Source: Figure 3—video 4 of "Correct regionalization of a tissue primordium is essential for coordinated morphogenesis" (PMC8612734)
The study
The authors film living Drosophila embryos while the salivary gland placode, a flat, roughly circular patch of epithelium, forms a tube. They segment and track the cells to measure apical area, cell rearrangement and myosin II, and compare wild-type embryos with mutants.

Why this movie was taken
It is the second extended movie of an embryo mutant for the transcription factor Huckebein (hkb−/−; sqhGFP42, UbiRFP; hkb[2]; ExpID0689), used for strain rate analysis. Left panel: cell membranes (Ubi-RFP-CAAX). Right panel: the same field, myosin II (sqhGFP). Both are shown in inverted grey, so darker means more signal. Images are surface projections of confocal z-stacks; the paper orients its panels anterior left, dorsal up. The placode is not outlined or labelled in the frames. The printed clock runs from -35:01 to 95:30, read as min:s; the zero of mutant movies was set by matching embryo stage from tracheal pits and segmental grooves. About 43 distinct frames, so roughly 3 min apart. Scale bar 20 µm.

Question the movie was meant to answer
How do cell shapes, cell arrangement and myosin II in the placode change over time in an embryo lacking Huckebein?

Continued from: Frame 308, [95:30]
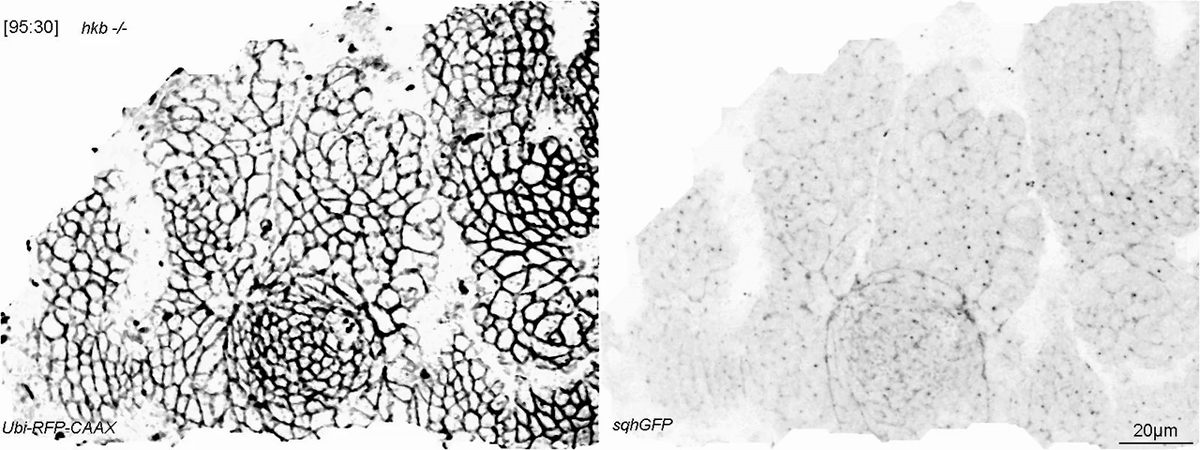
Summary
The salivary gland placode normally turns a flat epithelium into a tube: actomyosin shrinks apices at the dorsal-posterior corner, and neighbouring cells elongate and rearrange toward the pit. In this Huckebein mutant the epithelium stays flat from -35:01 to about 0, with scattered myosin and rounded, probably mitotic cells. A myosin-lined seam appears by 12:44, and a compact patch between two such lines stands out by 22:17. From 28:39 to 41:23 a cluster of small apices forms near the patch's middle while the corner cells stay broader. Median apical area in the middle falls from about 17 µm² at 22:17 to 12 µm² at 47:45, then levels off near 10 to 11 µm². From 47:45 constriction spreads and myosin forms a denser mesh, probably both junctional and apicomedial; the dorsal-posterior corner constricts only at 63:40 to 66:51. By 66:51 a myosin cable curves around the dorsal and posterior edge, and the anterior side is continuous by about 86 min. At 95:30 the placode is a disc of small apices with thin, concentric rim cells, its anterior-posterior span down from about 54 to 42 µm. No narrow pit is resolved, although the disc may be the floor of a broad, shallow depression.

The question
The movie answers partly. Cell shape is clearest: apices shrink first near the centre (28:39, 41:23), then broadly (54:07, 66:51), and rim cells become thin and concentric by 95:30. In the study's two control movies, constriction sits in the dorsal-posterior corner and a pit is open there by about 5 to 10 min. Myosin goes from weak and scattered (-35:01) to a mesh and partial cable (66:51), but in the middle it never shows a strong single focus. Rearrangement is mostly unanswered: wedge-shaped cells suggest rosettes at -22:17 and 12:44, at or near the placode's edge, but no neighbour exchange can be followed to completion at 3 min spacing. Huckebein therefore seems to position and focus constriction rather than enable it. The companion mutant movie shows the same central disc and ring, and later its ring narrows from roughly 50 to under 20 µm as the disc disappears from view, so internalisation is probably delayed and broad rather than absent. Tracking, strain rates and cross-sections are needed.

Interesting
First, concentric myosin strands follow several rows of thin rim cells (about 70 to 95:30). Tension may be shared across rows rather than carried by one cable, or the rows may be the slanting walls of a wide bowl. I am moderately sure of the pattern and less sure of the cause. Cross-sections and laser cuts of successive rows would test this.

Second, the cable appears piece by piece: an anterior line by 12:44, a posterior one by 22:17 to 28:39 that is straight and continuous at 47:45, and a dorsal section from 57:18 to 63:40. Wild-type placodes build theirs from two retained parasegment-boundary cables and a new dorsal link (PMC3562440), so the assembly route probably does not need Huckebein. The anterior line weakens around 35 min, so I am less sure it is one continuous structure. A segment-boundary marker with a placode marker would tell.

Third, cells may divide inside the placode. A large round cell lies within the anterior line at 38:12 to 41:23, and another inside the dorsal arc at 79:35 is replaced at 82:46 by smaller round cells with a myosin bar between them. Other work found abnormal gland-cell division and death in hkb mutants, and blocking that death rescued the central invagination (PMC10869137). The granules in the dorsal-posterior disc after 89 min could be debris of a dying cell. I am fairly confident of the 79:35 division, less that the cell is secretory gland. Mitotic and death markers with a placode label would test it.

